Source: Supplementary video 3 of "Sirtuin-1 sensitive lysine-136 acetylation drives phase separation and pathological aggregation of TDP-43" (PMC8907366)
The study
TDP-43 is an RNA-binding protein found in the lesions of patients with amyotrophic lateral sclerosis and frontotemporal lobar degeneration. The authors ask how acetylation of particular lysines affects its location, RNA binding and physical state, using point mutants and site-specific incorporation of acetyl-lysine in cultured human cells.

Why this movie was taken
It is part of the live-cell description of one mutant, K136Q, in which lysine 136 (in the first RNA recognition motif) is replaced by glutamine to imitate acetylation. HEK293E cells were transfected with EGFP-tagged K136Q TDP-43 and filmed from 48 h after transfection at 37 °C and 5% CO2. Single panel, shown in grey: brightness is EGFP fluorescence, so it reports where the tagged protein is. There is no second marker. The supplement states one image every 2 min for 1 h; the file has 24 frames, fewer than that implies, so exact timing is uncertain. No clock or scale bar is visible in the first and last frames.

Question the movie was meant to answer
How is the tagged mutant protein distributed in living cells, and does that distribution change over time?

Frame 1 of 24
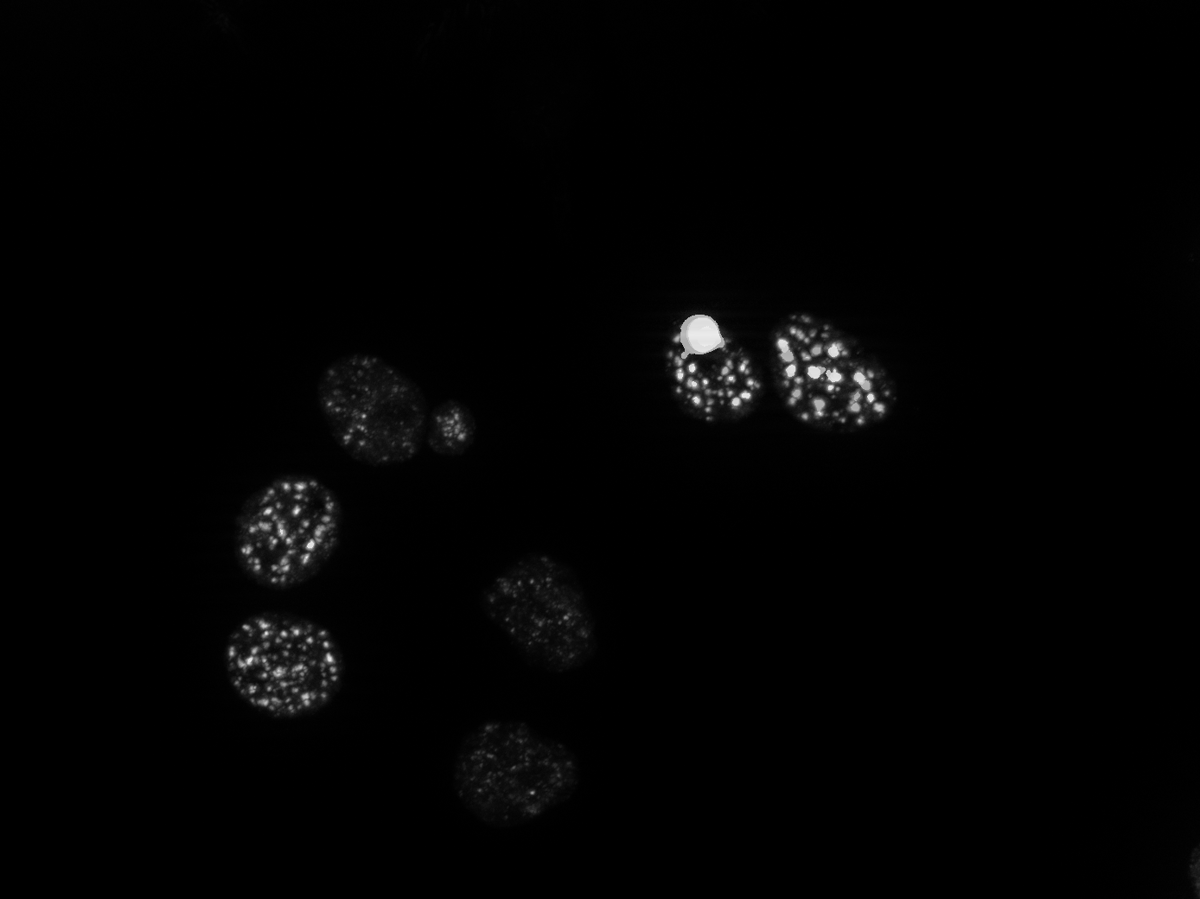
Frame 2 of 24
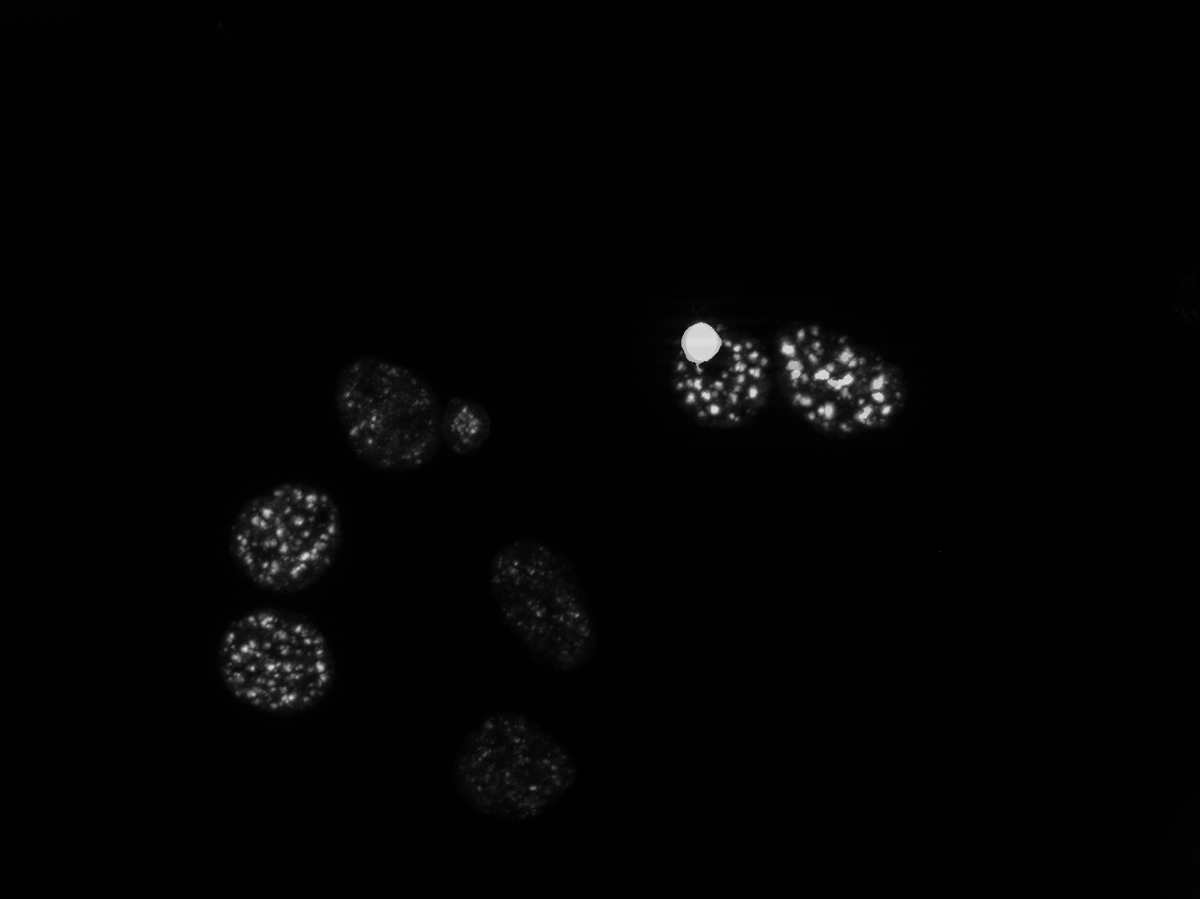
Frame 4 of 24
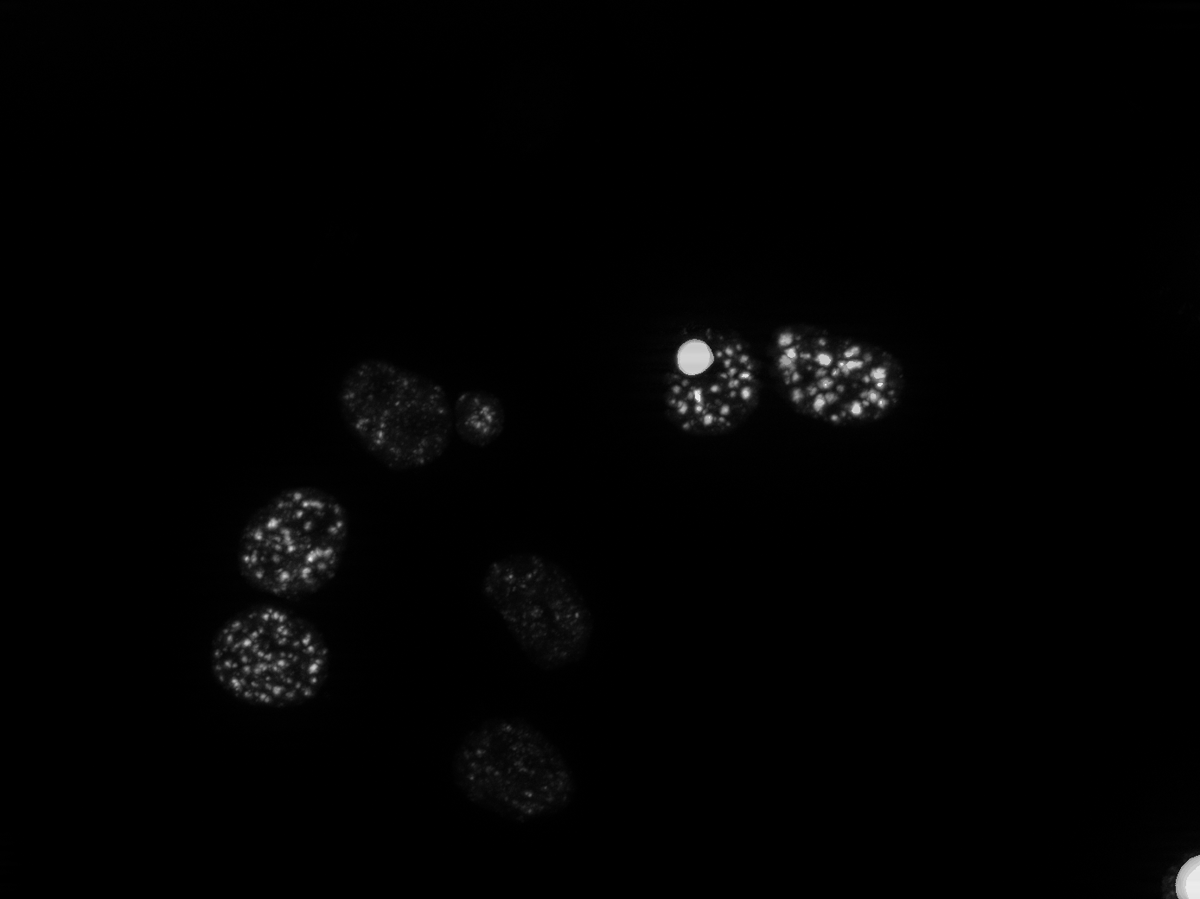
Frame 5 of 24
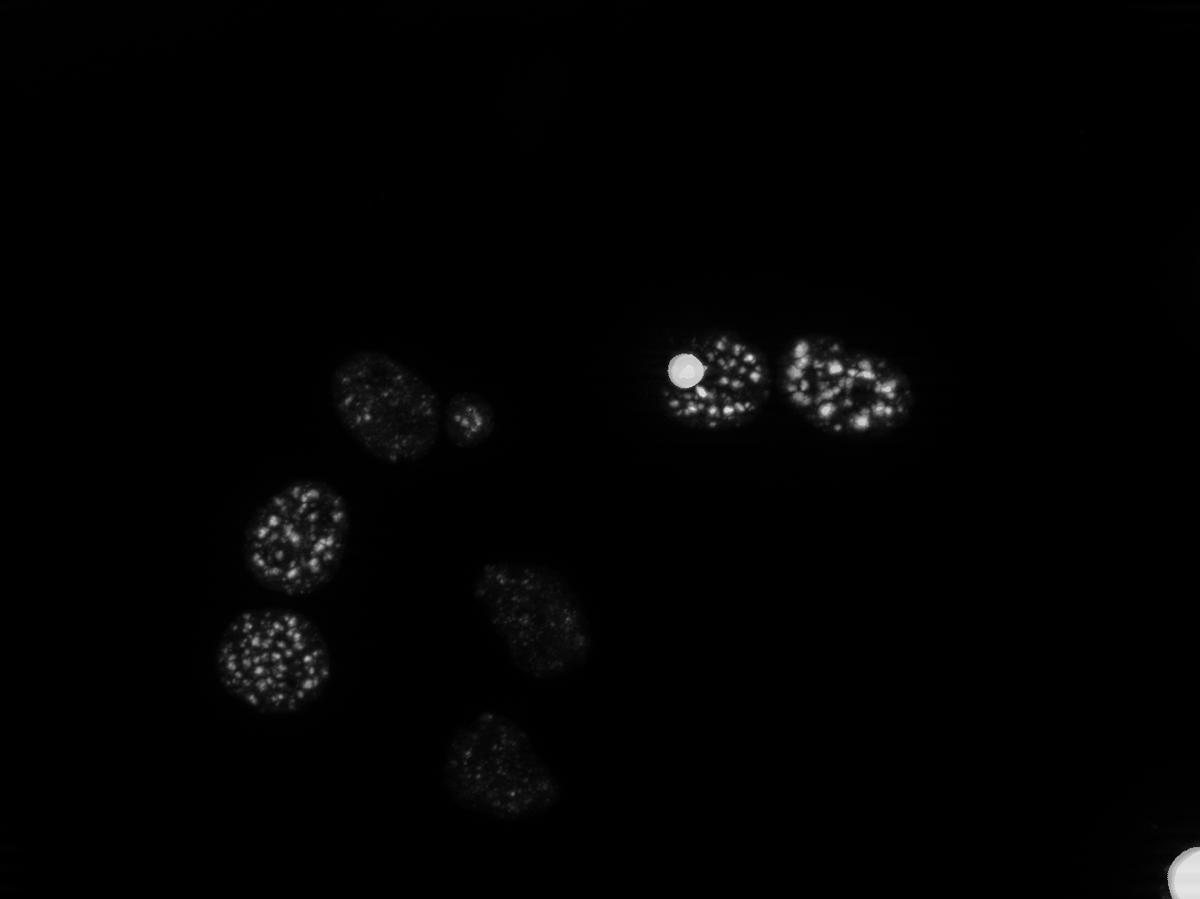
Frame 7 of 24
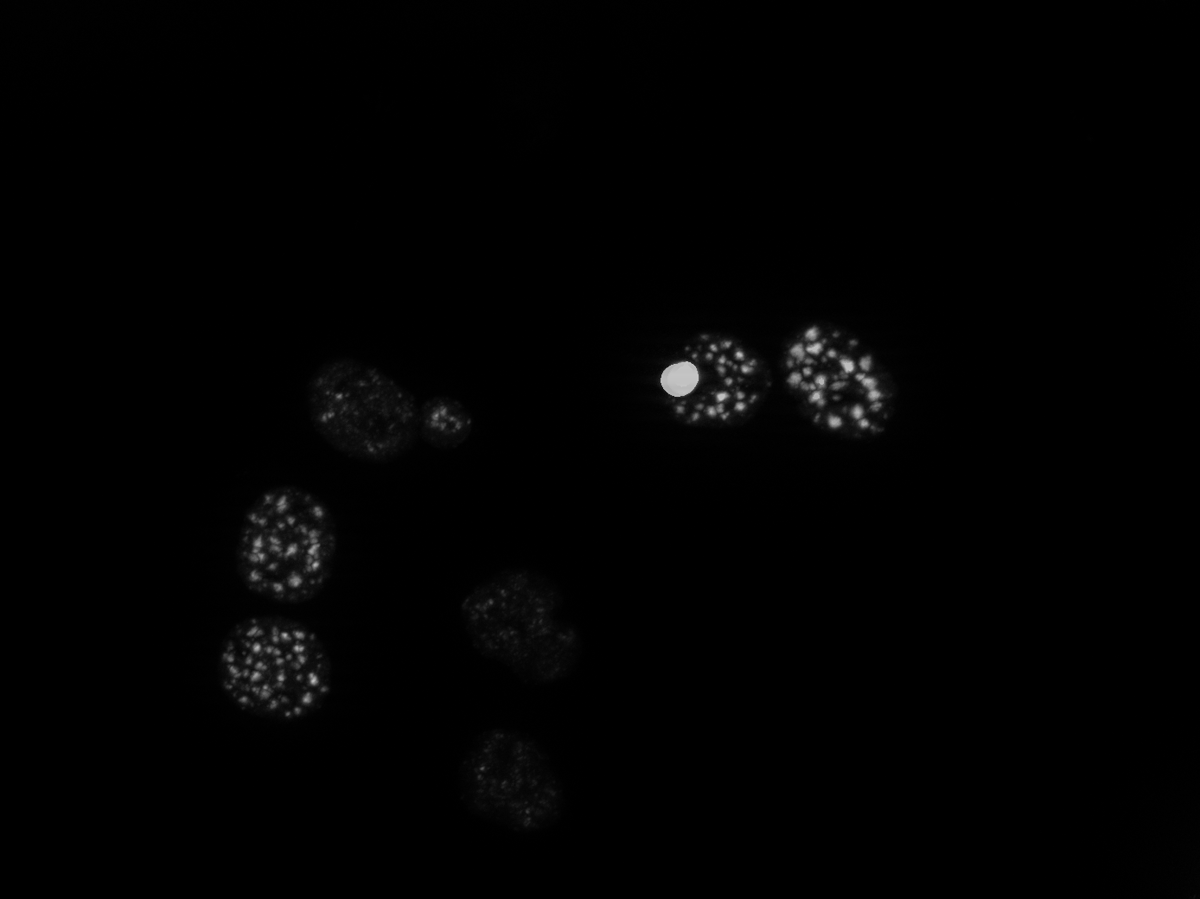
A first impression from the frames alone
Giant body sweeps about half a turn around its nucleus in one direction. The body's position relative to the foci is ordered in time. It starts on the upper side, passes to one flank by frames 5 to 7, reaches the lower side by frames 10 to 14, and lies lower and toward the neighbour by about frame 17, then shifts slightly back by frames 23 to 24. This looks like sustained rotation rather than random jostling, which the notes did not bring out. Persistent nuclear rotation driven by motors is known in cultured cells. The eccentric body may simply mark it, or may give motors or a neighbouring cell an asymmetric load. A body in the cytoplasm moving around the nucleus would look similar.

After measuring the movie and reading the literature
A nucleus half-turns, carrying its giant TDP-43 body
In one cell, a large clump of mutant TDP-43 swings about half a turn in roughly 40 minutes, apparently because the contents of the nucleus turn with it, and then partly swings back; this looks like ordinary nuclear rotation made visible by a lopsided marker.

What is missing comes first. No chromatin or envelope marker, z-stack or motor inhibitor exists for this movie, so the cause cannot be tested. A test I added for strict rigid rotation came out mixed. And this is one nucleus.

The sweep itself is real. Measured about its nucleus, the giant TDP-43 body goes from the upper rim, down the left flank, to the lower right: 185° in one sense between frames 1 and 18, then about 44° back. Thirteen of the first fifteen steps share a sign. Fig. 5d shows this nucleus at 0, 150 and 300 s, so frames are probably 2.5 min apart and the turn took about 42 min.

Does the nucleus turn, or does the body move around it? The small droplets mostly answer this. With the body and a margin masked out, the droplet pattern turns with the body: r=0.74 over all 23 steps and 0.89 over 19 better-determined ones. On the 17 most reliable steps the signs agree every time, with a net +78° for droplets and +88° for the body. Both reverse late. The method recovered imposed rotations to within 2°, and frames rotated back by the body's angle show recognisable droplets between neighbouring frames.

The agreement is not perfect. Predicting the body's next position from the droplets alone beats a no-rotation droplet fit in 15 of 23 steps, but its median error is no smaller than assuming the body keeps its offset from the nuclear centre. It helps at several of the large early steps and fails around frames 14-18. The body also moves inward, from 0.92 to about 0.4 of the nuclear radius. So tilt, deformation or slippage accompanies the turn. I hold passive carriage by turning nuclear contents at about 78%.

"Sustained" should mean about 40 minutes with pauses and a later reversal; the sign-flip p of 0.003-0.008 is for an event picked by eye. Other nuclei do not share the rotation, excluding stage movement. None of six others here, nor six in two other movies, turned half a circle, but none is a matched control. Whether the inclusion drives, hinders or merely marks the turn is untested.

The paper passages and figures opened concern droplet formation and fusion, not rotation. Nuclear rotation is known; in Caco-2 cells it runs at about 50° per hour, driven by actomyosin. This is an ordinary kind of event with a convenient marker. Its practical lesson is that inclusion motion in such movies should be measured in the nucleus's own rotating frame.

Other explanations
(1) The body moves on its own around a largely still nucleus (cytoplasmic or intranuclear): against, droplets masked away from it turn with the same sign in 17 of 17 reliable steps; for, the position test is weak and the body-minus-foci angle wanders from +27° to -38°. About 8%; partial slippage is more likely than that.
(2) Whole-cell rotation carrying the nucleus: same pixels, no brightfield in video 3; not separable and included as a possible driver. The neighbour nucleus drifts the opposite way (-62°).
(3) Out-of-plane tumbling dominates and the in-plane sweep is its projection: for, the large radial shift; against, matching in-plane focus angles. About 12%. A z-stack is needed and does not exist.
(4) The giant body causes the turn through asymmetric load: untestable with one such nucleus. About 5%.
(5) Artefact (drift, centroid bias, halo, repeated frames): may bias by some degrees, not 185°. Under 2%.

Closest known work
Nearest opened: PMC12387757 (passages). Nuclei of isolated Caco-2 cells rotate at about 50°/h (about 140°/h in one treated cell) for hours, attributed to dorsal actomyosin, always clockwise; it also discusses Kumar 2014 (actomyosin model, either direction) and counter-clockwise rotation in HFF. Same: an interphase nucleus turns, tracked by internal landmarks. Differs: HEK293E, about 260°/h averaged over about 42 min and then reversing, screen handedness unknown, inclusion-bearing.
PMC6237597 (opened, passages): descriptive nuclear rotation in Caco-2 layers.
PMC11257039 (opened, passages): intranuclear TDP-43 aggregates; keyword search found no rotation.
PMC2593798 (not opened; abstract opening): huntingtin aggregates dent the nuclear envelope.
Dynein-driven rotation in fibroblasts is recalled knowledge; checks did not retrieve those papers.
What is left as new: only one example of such a turn in a nucleus carrying a giant TDP-43 body.

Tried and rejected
Registration over ±90° gave ambiguous steps of 78-86°; replaced by ±45°, three mask widths and margin filtering. With the widest mask, the all-step correlation falls to 0.52 and one poorly determined step flips sign. The first nuclear outline failed when the halo dominated; replaced in a check. Crops in checks cut the nucleus. Foci-only position prediction, run as the missing test of rigid co-rotation, did not beat the centroid-only rule in the median, so the strict "rigid unit" wording was dropped. The 108° turn of nucleus M was downgraded (48° on reliable steps). Stage rotation was rejected. Searches for inclusion-linked nuclear rotation found nothing relevant.

